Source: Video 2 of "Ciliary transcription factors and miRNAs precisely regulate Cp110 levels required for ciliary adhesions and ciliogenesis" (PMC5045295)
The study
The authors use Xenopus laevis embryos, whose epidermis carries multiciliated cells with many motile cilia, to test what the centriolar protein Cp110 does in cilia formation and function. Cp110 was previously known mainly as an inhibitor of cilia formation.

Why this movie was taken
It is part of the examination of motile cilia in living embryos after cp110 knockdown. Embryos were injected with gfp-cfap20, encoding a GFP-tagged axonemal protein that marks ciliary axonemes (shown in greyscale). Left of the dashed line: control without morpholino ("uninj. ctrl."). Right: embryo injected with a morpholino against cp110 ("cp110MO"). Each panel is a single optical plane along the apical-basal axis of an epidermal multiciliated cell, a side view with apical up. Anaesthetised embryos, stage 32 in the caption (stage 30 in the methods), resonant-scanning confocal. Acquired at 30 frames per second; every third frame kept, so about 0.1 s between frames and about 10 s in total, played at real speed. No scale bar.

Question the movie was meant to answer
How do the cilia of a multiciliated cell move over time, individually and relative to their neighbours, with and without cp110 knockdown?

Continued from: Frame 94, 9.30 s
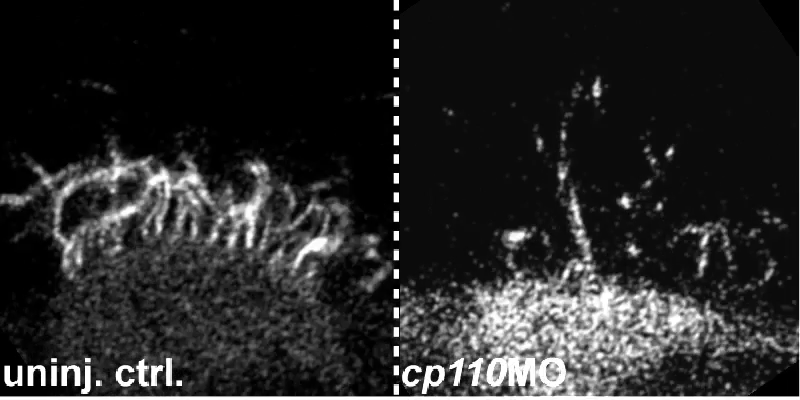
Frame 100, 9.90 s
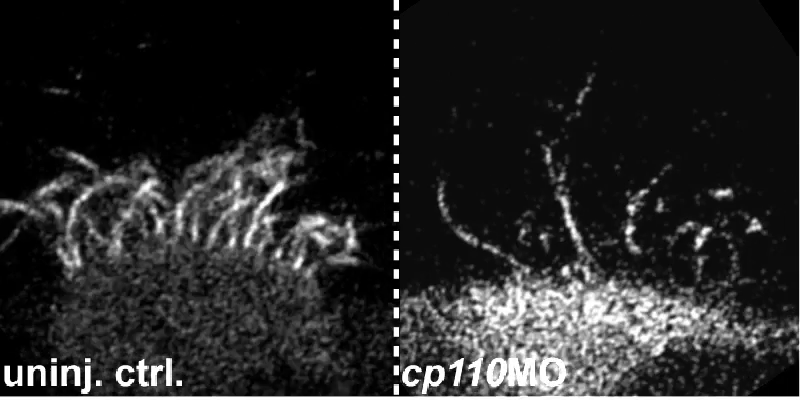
The control cell's cilia again sort into phase groups. Neighbouring shafts stand extended across much of the dome at 9.50 s, then form two adjacent groups by 9.70 s, each arching toward the same flank from evenly spaced bases. By 9.90 s the central group leans tall and oblique beside a flank group folded low. This second two-group pattern modestly strengthens the metachronal reading of 7.90 s, though wave travel remains unresolved.

In the morphant, the lateral cilium shows nearly the same outward curve at 9.50, 9.70 and 9.90 s and is displaced or out of plane between, extending the series of returns seen since 0.40 s. Their uneven spacing earlier means this short regular run does not reveal a beat rate. The central cilium folds sharply at 9.60 s, or is crossed by a neighbour, and stands again by 9.80 s, out of step with its neighbours, while the flank hook still holds its place.

Cp110 loss thus leaves few axonemes, some still bending widely and others nearly stationary, without a shared stroke. Impaired basal-body docking or alignment could explain this, which a single plane per condition cannot test.

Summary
Xenopus multiciliated cells move fluid by bending many axonemes on anchored basal bodies. In the control cell, evenly spaced cilia changed posture in nearly every sample while their bases stayed put. Neighbours often shared a bend: flank cilia gathered into a bundle by 2.20 s, bends were graded along the row at 3.00 s, and two adjacent groups arched alike at 7.90 and 9.70 s. Dynein-driven beating of aligned basal bodies with fluid coupling probably produces this.

The cp110 morphant cell carried few, scattered axonemes in this plane, and they moved unequally. The central cilium was hooked at 0.00 s, upright at 2.00 s, gently curved at 6.30 s and standing by 9.80 s, from nearly the same base. A lateral cilium left and regained one outward curve throughout, in about a quarter of frames. By contrast, the shaft of a flank hook kept its place in every frame. Neighbours rarely shared a posture. Cp110 loss therefore appears to leave too few cilia, some weakly motile, without a common stroke.

The study's view from above supports this: control cilia lie along one shared axis, a moderately affected morphant's fewer cilia sweep along differing axes, and a strongly affected cell's cilia hardly move. Its flow movie reports 14 µm/s after knockdown against 181 with control morpholino and 229 uninjected.

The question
The movie answers this partly. Individually, control cilia pass through extended, arched and folded postures; relative to neighbours they move in local phase groups (2.00, 3.00, 7.90, 9.70 and 9.90 s). Some morphant cilia also bend repeatedly (lateral cilium at 0.40, 2.00, 4.20, 6.00, 8.80 and 9.90 s), others hardly shift, and neighbours hold unrelated postures (2.00, 3.40, 6.30 s). Fewer cilia and lost coordination are the clear differences; reduced motility in some survivors is likely here and clearer in the strongly affected cell seen from above. Beat frequency, stroke direction and metachronal wave travel remain unresolved at 0.1 s sampling, and each frame may span much of a beat. One cell and one plane per condition, without rescue, cannot show how general or specific the defect is.

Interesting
1. Some morphant cilia reach far above the cell surface (2.00, 9.90 s), in a typical frame roughly 1.7 times as high on screen as the control canopy. Fewer cilia might share more axonemal precursors, or Cp110 might limit length. Low confidence: there is no scale bar, magnification may differ, and the control cilia are folded. Measure lengths in fixed, calibrated cells, with graded knockdown and rescue.

2. The morphant cell body is about as bright as its brightest axonemes, whereas control axonemes are about five times brighter than their cell body. Unused GFP-Cfap20 could accumulate because few axonemes formed. Moderate confidence in the difference, since a ratio within one panel depends less on display gain; low in its cause, since injected dose or sparse axonemes could explain it. Match exposure, co-inject a tracer, and stain basal bodies to see whether they are present, docked and aligned.

3. Motility differs between axonemes of one morphant cell: the lateral cilium returns to its curve at uneven gaps, while the flank hook's shaft stays put for 10 s and only its distal end rearranges. Each basal body might be anchored or aligned differently, or some axonemes might lack working motors. Moderate confidence in the contrast, low in the cause, since a cilium beating across the plane can keep its proximal part in view. High-speed imaging of single cilia, with basal-foot and dynein staining, would separate these.

